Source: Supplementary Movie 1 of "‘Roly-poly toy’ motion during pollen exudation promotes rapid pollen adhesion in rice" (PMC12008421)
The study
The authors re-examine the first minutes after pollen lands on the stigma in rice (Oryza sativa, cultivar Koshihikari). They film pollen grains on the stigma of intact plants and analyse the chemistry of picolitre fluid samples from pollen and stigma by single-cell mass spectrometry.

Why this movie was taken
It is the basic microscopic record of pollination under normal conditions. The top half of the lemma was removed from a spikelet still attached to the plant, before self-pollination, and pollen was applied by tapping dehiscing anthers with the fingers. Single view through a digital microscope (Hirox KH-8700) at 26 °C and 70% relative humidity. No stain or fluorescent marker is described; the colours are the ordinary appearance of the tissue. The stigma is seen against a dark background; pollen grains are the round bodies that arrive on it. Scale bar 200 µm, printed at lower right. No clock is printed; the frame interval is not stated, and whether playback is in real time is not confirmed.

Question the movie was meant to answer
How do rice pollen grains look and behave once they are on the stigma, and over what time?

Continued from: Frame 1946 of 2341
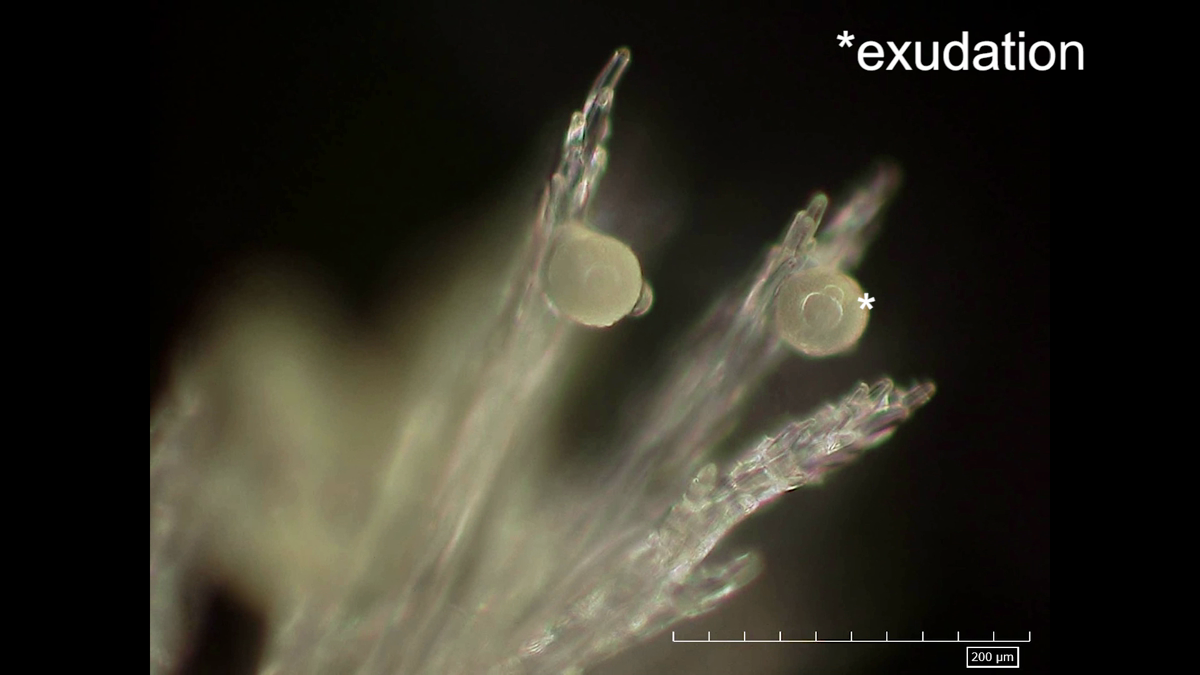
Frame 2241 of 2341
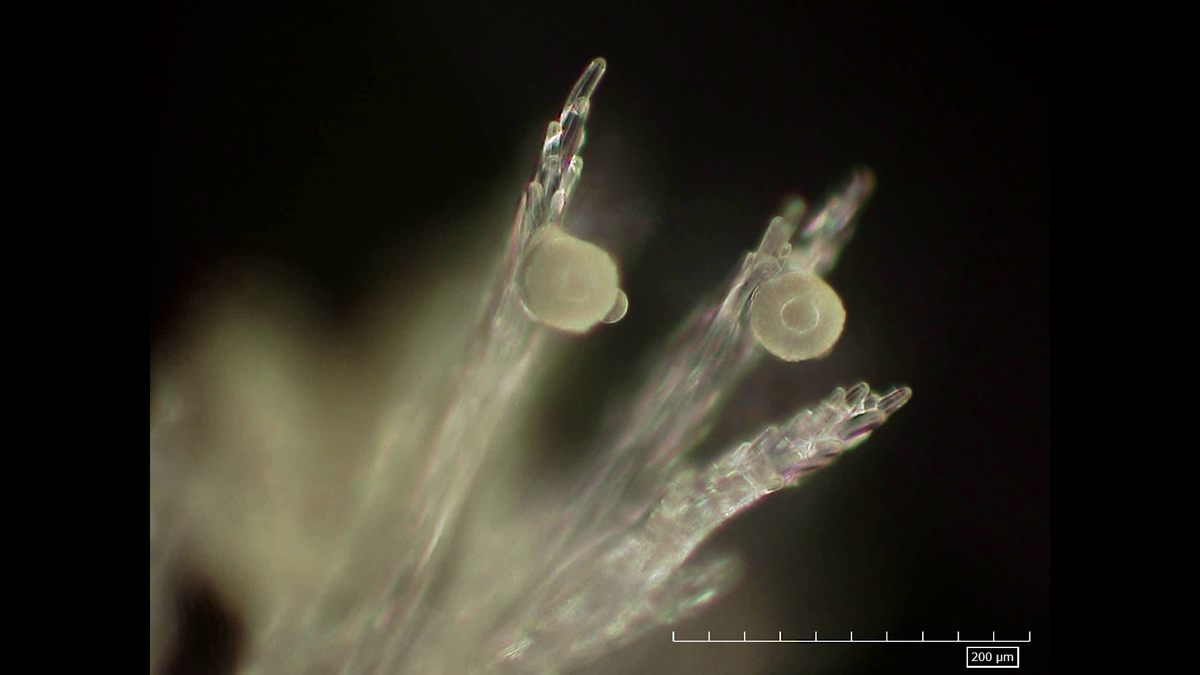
Exudate probably goes on accumulating on the front grain in small amounts: whenever focus reaches its rim, the outline is more uneven than before, with low irregularities on the air-facing and lower edges approaching 1 µm. Fluid beading up at many points fits this, but a wall wrinkling after the earlier volume loss could look alike. The side grain's lower edge roughens slightly as well.

The front grain's bead fades gradually as focus sinks toward the rim, as it did the last time focus lay there, so it is probably only hidden. The gap in the ring where it lay also closes, so some spreading of the fluid or a slight turn of the grain is not excluded. The bead shows no lengthening that would mark a facing tube tip.

The side grain's dome keeps its site and now shows a clear interior and crisp outer edge, projecting about 7 µm; its clarity comes with focus and is not evidence of new outflow. Its shoulder at the papillae and the pale edge under the contact persist, so the foothold probably holds. Both grains remain about 52 µm wide, drift roughly 13 µm with their branches, and show no elongating tube.

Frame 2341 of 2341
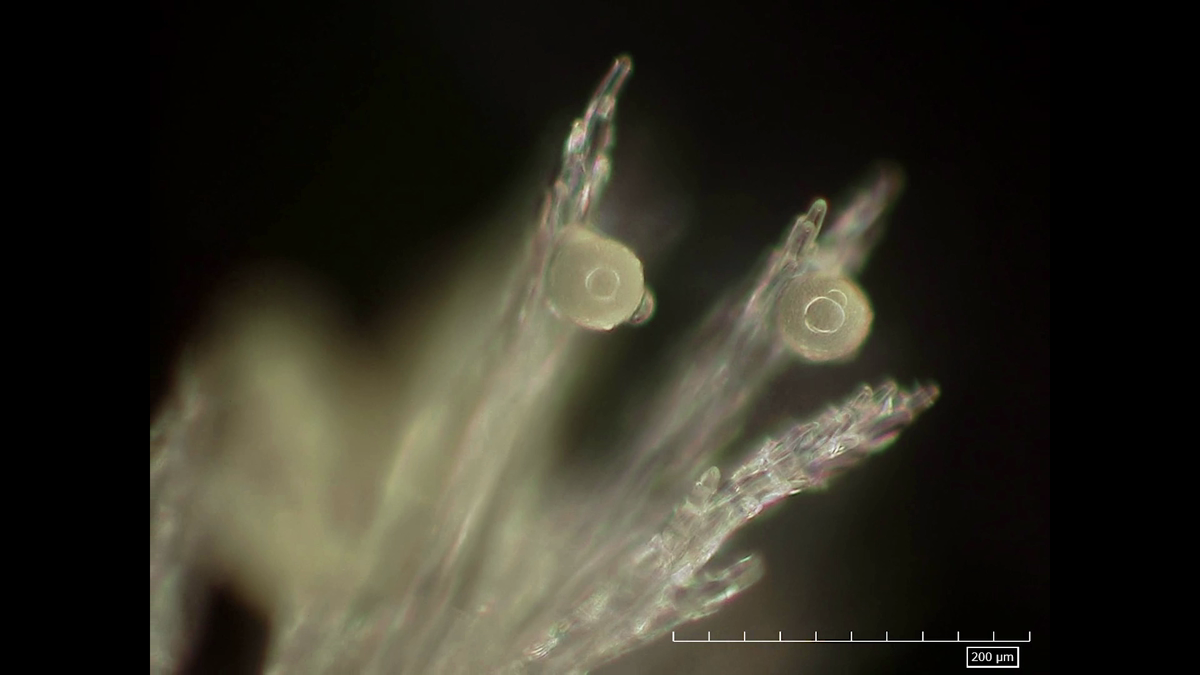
The front grain probably still carries its bead of exudate: it reappears about 12 µm wide at the same place beside the ring as soon as focus returns to the grain's exposed face, and then holds steady. Its persistence suggests a solute-rich or coated droplet, or one refilled from the grain, though a pore or a tube tip seen end-on remains possible.

The side grain's dome also endures at its site, projecting about 7 µm, softened only by focus. Its central ring returns without a bead, again favouring a lamp reflection. Both grains stay about 52 µm wide and shift roughly 15 µm with their branches, so the attachments hold.

The record ends with both grains attached, probably exuding, about 5–6% narrower than when they began to respond, and without a visible tube. Adhesion came first, then darkening and sudden shifts, then droplets with shrinkage and a bridged contact, and last a near plateau with slow roughening. True elapsed time, the fluid's source and its chemistry cannot be read here; the picolitre sampling should help with the last two.

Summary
A rice stigma catches pollen on feathery branches of turgid papillate cells, which must supply water to each grain by contact. Times are frame numbers; the authors' stated event times fit about 30 frames per second of playback. The stigma was bare at first (frame 11). One grain stuck to the front of a branch by about 309 and another to the side of its neighbour by about 321, and both stayed outwardly quiet, 53–54 µm wide, to about 660. The side grain then darkened by about a tenth (665–700) and jumped 5–6 µm toward its branch (709–717). Bumps rose on it (from about 730 and 750), one becoming a clear dome about 8 µm high by 1221. The front grain rolled about 24 µm (789–861), bringing a bump seen from about 825 to face us as a lasting bead. The side grain's lower bump vanished into the contact as a foot-like bridge appeared (821–837), and a later upper bump followed (1340–1377). Both grains narrowed by 5–6% by about 1300–1500, then held near 52 µm while their rims slowly roughened. The papillae looked intact, and no elongating tube appeared.

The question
The movie answers in part. After landing, the grains are round, dense and firmly attached. About 11–12 s of playback after capture, the side grain darkens, jumps and then raises bumps that probably hold fluid; the front grain follows about 2–3 s after that jump. Both lose roughly 15% of their volume over the next 20 s or so, and then change little. This supports the order adhesion, rising transparency, movement, visible exudation and contact bridging, with no visible germination. In the side grain the darkening was not caused by focus, since its neighbours kept their brightness, but it later partly reversed; in the front grain focus may contribute. Whether playback is real time, and whether there are edits, is unconfirmed. Imaging cannot identify the fluid or its source. Only two grains were followed, with no unpollinated or incompatible comparison.

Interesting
First, the grains shrink while exuding, although pollen on a dry stigma is expected to take up water. The lost volume, over 10 pL if the grains stay spherical, far exceeds the visible dome of about 1 pL, so water probably leaves into the air or the stigma. The side grain's width was steady before it responded, which argues against simple drying from landing. I am fairly confident of the narrowing, less of the volume; weighing humidity effects and imaging from two angles would test it.

Second, droplets near the contact vanish into it, the lower one within about 8 frames as the foot appears, while the dome away from the contact persists although picolitre water droplets should dry quickly at 70% humidity. The foot is thus probably a meniscus fed by exudate, and the dome solute-rich, coated or refilled. My confidence is moderate; sampling both sites, with callose and wall stains to exclude a tube tip, would test it.

Third, bumps at separate sites on a single-pored grain, and rims that roughen late, suggest that fluid crosses or spreads over the wall. My confidence is low to moderate, since wrinkling of a shrunken wall or papillar fluid could look alike. Labelling grain and stigma water separately, with cryo-SEM of the wall, would distinguish these.

